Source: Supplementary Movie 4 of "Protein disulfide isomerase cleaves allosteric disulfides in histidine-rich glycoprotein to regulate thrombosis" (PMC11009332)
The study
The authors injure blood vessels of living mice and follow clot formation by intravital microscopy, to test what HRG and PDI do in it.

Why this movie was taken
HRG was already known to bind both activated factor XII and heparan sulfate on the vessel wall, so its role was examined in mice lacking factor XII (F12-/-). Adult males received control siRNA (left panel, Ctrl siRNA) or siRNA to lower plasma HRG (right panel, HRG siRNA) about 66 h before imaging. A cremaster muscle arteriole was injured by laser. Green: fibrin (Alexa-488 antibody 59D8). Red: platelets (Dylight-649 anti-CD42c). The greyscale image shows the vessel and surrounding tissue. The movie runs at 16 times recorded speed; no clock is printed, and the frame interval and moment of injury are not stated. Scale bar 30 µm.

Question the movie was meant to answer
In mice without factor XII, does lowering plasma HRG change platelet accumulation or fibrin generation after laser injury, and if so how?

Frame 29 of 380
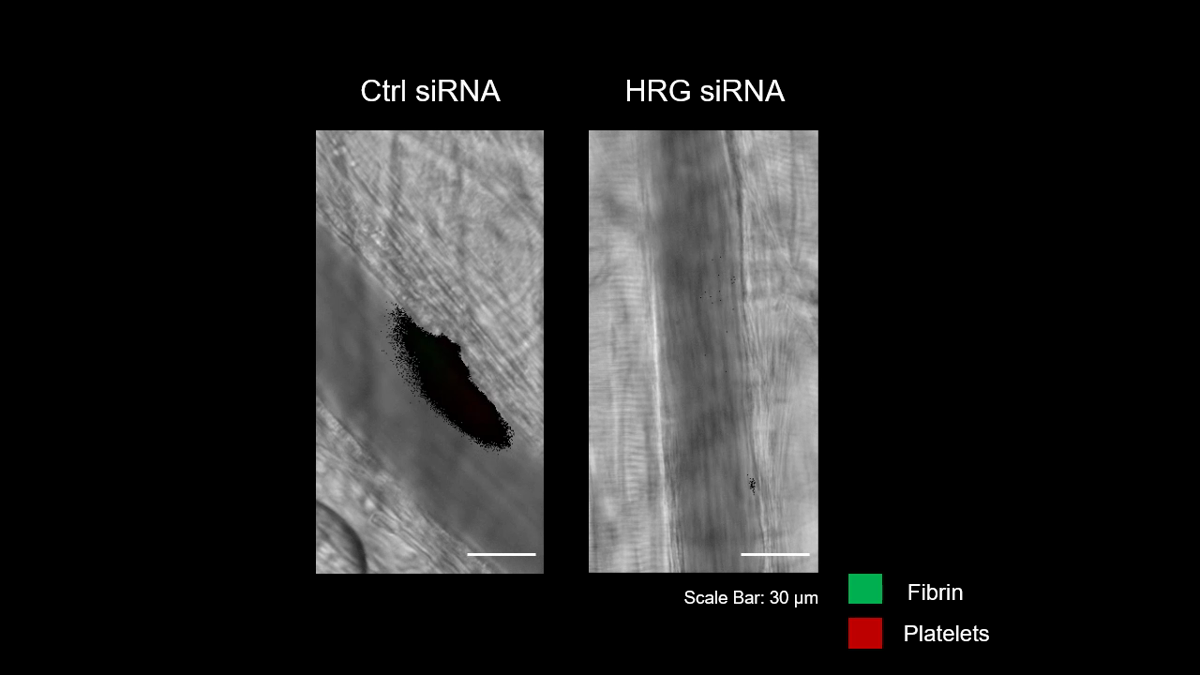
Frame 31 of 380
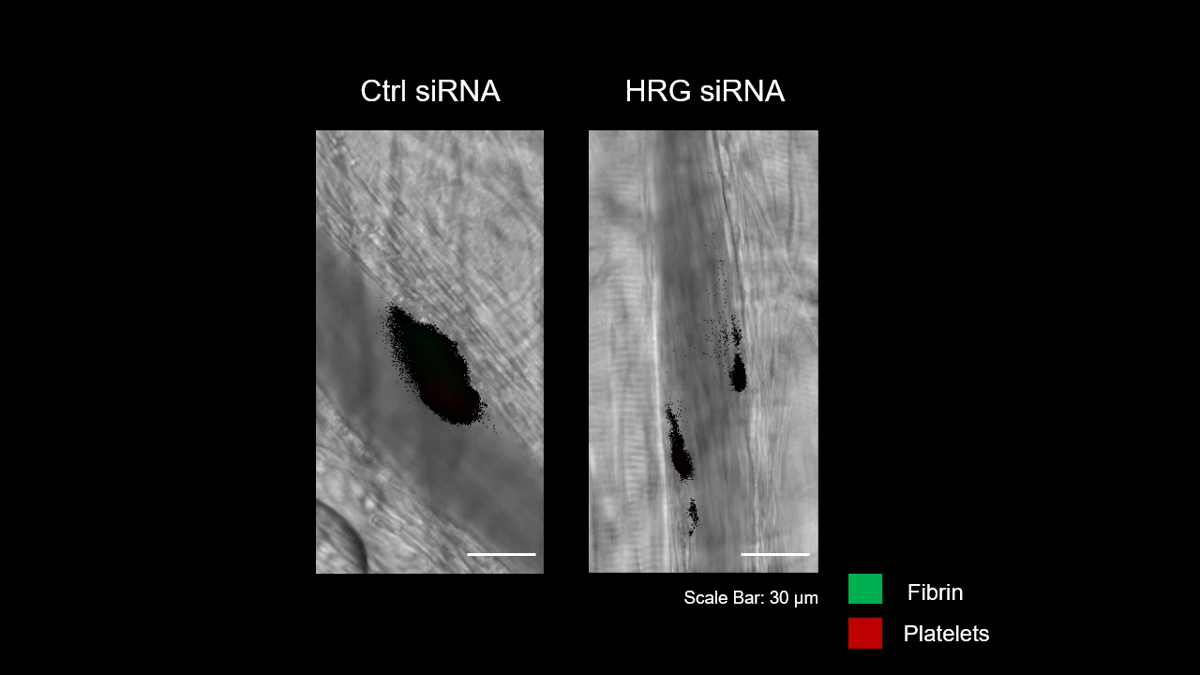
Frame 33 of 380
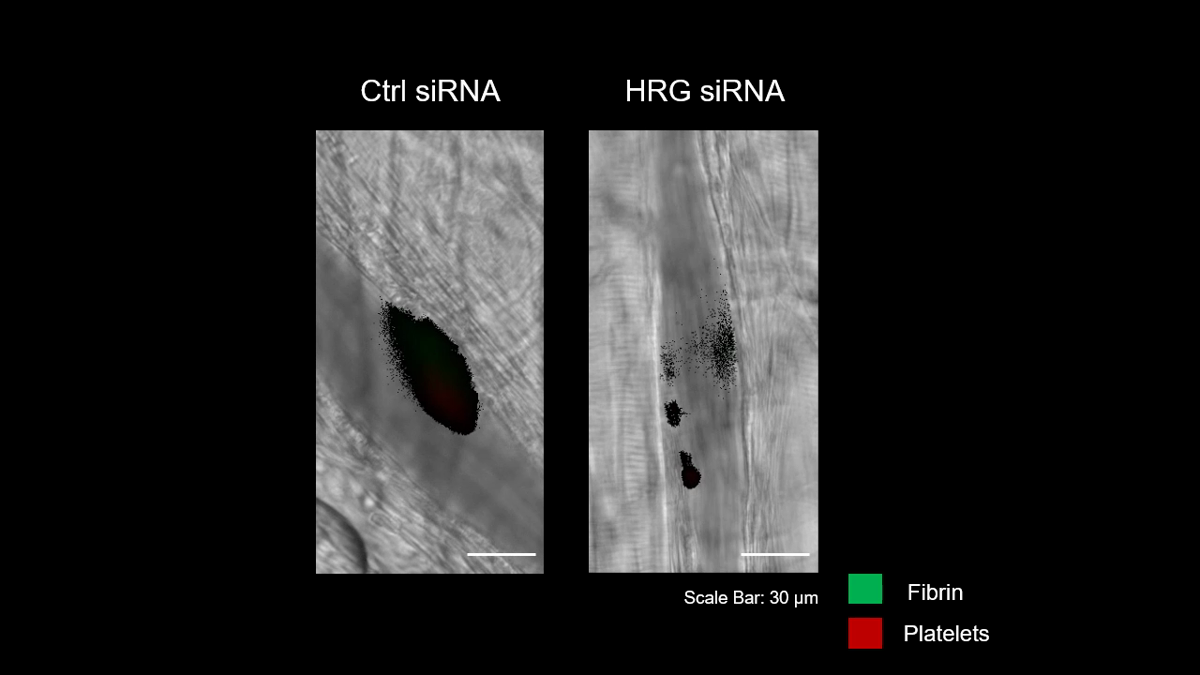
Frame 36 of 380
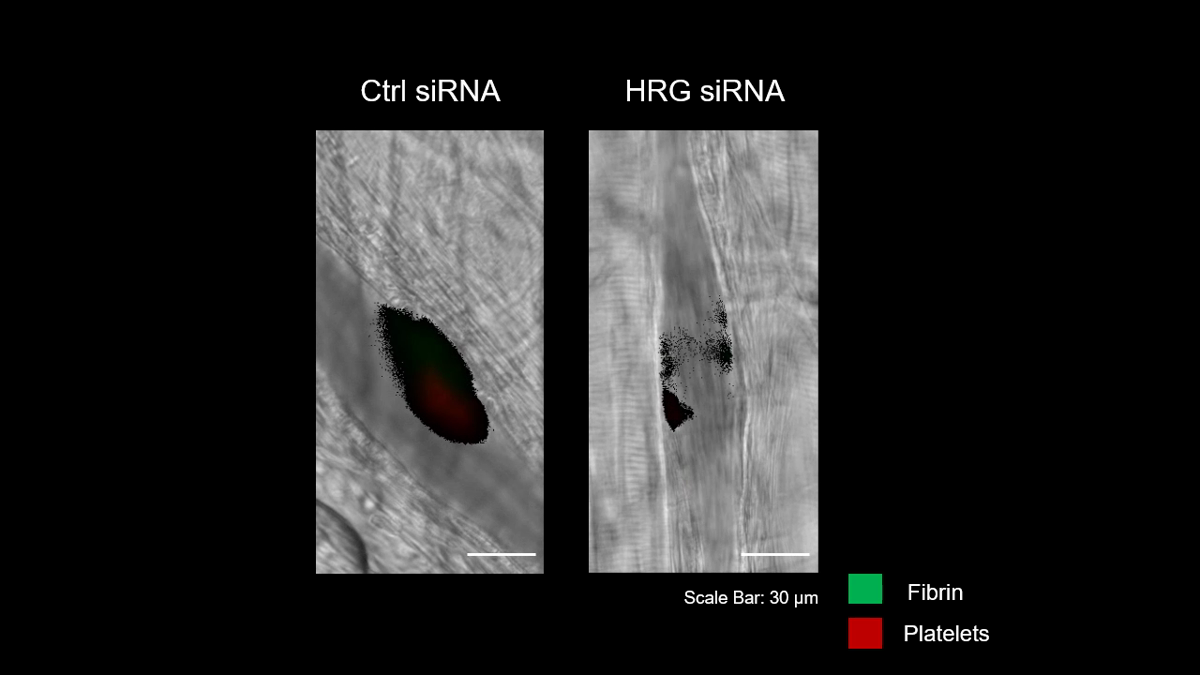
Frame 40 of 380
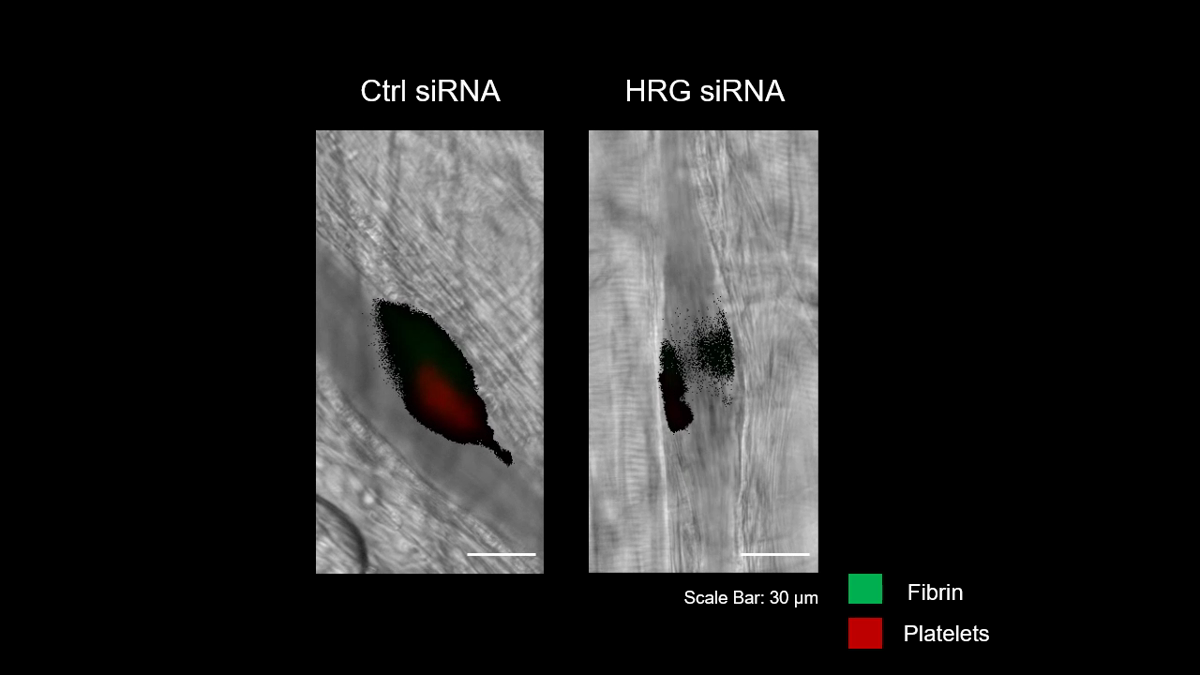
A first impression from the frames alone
Without factor XII, the low-HRG arteriole makes a smaller clot with less fibrin, the opposite of losing a brake. Seen: both walls respond at nearly the same time, yet from about frame 55 the control carries much more anti-CD42c and 59D8 signal. By the end its fibrin deposit is several times larger. Established: HRG binds factor XIIa and heparan sulfate, and heparan sulfate supports antithrombin. Inference: with factor XIIa absent, the remaining HRG action may be procoagulant, for example by occupying heparan sulfate so that antithrombin restrains thrombin less. This is one vessel per condition, with unequal calibre, unknown injury size and unmeasured HRG, so cause is not shown.

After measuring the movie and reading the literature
Low-HRG clot is smaller when factor XII missing
In mice lacking factor XII, the one filmed vessel with lowered HRG makes a much smaller clot with less fibrin than the one control vessel, which is the result the movie was made to show and which the paper measures and explains.

The observation is real, in one of one vessel pair. In F12-/- mice the control arteriole builds a far larger thrombus than the HRG-siRNA arteriole: displayed platelet signal integrates to 5.8 times and fibrin to 6.1 times as much. Fibrin is higher in control in all 353 frames from frame 28, and platelets in 341 of 353. The final deposit covers 1759 against 373 um2 with similar fibrin per pixel, so it is smaller rather than dimmer. Mask cut-off and clipping do not explain it. One detail is wrong: in frames 49-60 the control has fewer platelets, having lost almost all of them in one frame.

What remains untested comes first. I found no heparinase, antithrombin blockade or HRG restoration in FXII-null mice, so the heparan sulfate and antithrombin route in these thrombi is inferred. Antithrombin imaging used a PDI inhibitor, not HRG loss; heparanase was used only for HRG binding to cells.

This pair cannot show cause and exaggerates the effect. The HRG vessel is narrower, and its blood column shrinks to about half width after injury and pales; the control column pales too, less deeply. The paper's group effect is 37.8% for platelets and 35.3% for fibrin, in 26 and 29 thrombi with widely overlapping points.

The interpretation is the authors' own. Fig. 6 is titled with the prothrombotic role of HRG in the absence of FXII, shows HRG loss by blot, and shows more antithrombin activity of Hrg-/- plasma on endothelium. Genetic loss agrees: in Movie 5 the one DKO vessel has 7.5-fold less platelet and 6.8-fold less fibrin signal than the one F12-/- vessel, and the sign reverses when FXII is present; Fig. 7 gives 28 and 32 thrombi. That makes an off-target siRNA effect unlikely. The dual mechanism is drawn in Fig. 9; its heparan sulfate arm is reviewed elsewhere.

Other points count against an easy reading. The DKO fibrin P value is marginal. The gain-of-function HRG binds heparin more yet reduces thrombi when FXII is present. Control F12-/- fibrin in Fig. 6 is far above both F12-/- and wild type in Fig. 7, so the two experiments should not be compared with each other.

Conclusion: a true observation with a correct reading of direction, which is the planned and published result of the movie. Nothing is left as new.

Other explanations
(1) Vessel and injury differences. For: 1 v 1 vessel, unequal calibre, deeper narrowing and paling of the HRG vessel's column, movie gap above group effect. Against as sole cause: group data and DKO; the Reporting Summary states random allocation, no exclusions, and blinding where possible. Contributes to the size of this pair's gap: about 70%. Sole explanation of the group effect: under 10%. No calibre matching was found in the text searched. 
(2) Off-target siRNA effect. For: one HRG siRNA described, no rescue found in F12-/-. Against: DKO agrees. About 7%. 
(3) Display scaling. For: scaling is unstated. Against: ratio unchanged across mask cut-offs, no clipping, similar fibrin per pixel, paper curves agree. About 3%. 
(4) Another procoagulant route of HRG (fibrin binding, fibrinolysis, platelets). Not tested in F12-/-; about 30% as the main route. 
(5) Thrombi, not mice, are the counted unit, so P values may be optimistic (inference). Control F12-/- fibrin in Fig. 6e ends near 9e7, but F12-/- in Fig. 7h near 1.2e7 and WT near 4e7 (read by eye): the experiments are not on one scale, or siRNA-treated mice differ.

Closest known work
PMC11009332 (opened; source): same experiment, result, sign and mechanism; nothing is left as new. 
PMC5965931 (opened, passages): review; zinc-dependent HRG binding to endothelial heparan sulfate neutralizes anticoagulant glycosaminoglycans; same mechanism, no FXII-null thrombosis in the passages read. 
PMC6148461 (opened, passages): review; zinc aids HRG, HMWK and fibrinogen in neutralizing glycosaminoglycans; same mechanism, no FXII-null thrombosis in the passages read. 
PMC3022027 (not opened; abstract): mice lacking HRG have enhanced coagulation; opposite sign, and FXII loss is not mentioned.

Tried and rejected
Magnification difference: rejected, both bars 67 px. Repeated frames: one near-identical frame per panel. Clipping: none in any frame. Mask cut-off: no effect on the ratios. Dimmer staining instead of smaller deposit: rejected. 'Only the HRG vessel changes': rejected, the control column pales too. 'Control ahead from frame 55': wrong for platelets. Delayed fibrin onset: fibrin reaches half its final level at frame 94 v 177, not pressed because of one pair and thresholding. One-frame platelet losses (49 control, 64 HRG) and a 16% fibrin step (247, control): embolus, cut, focus or gain not resolved; platelet losses occur in both panels.

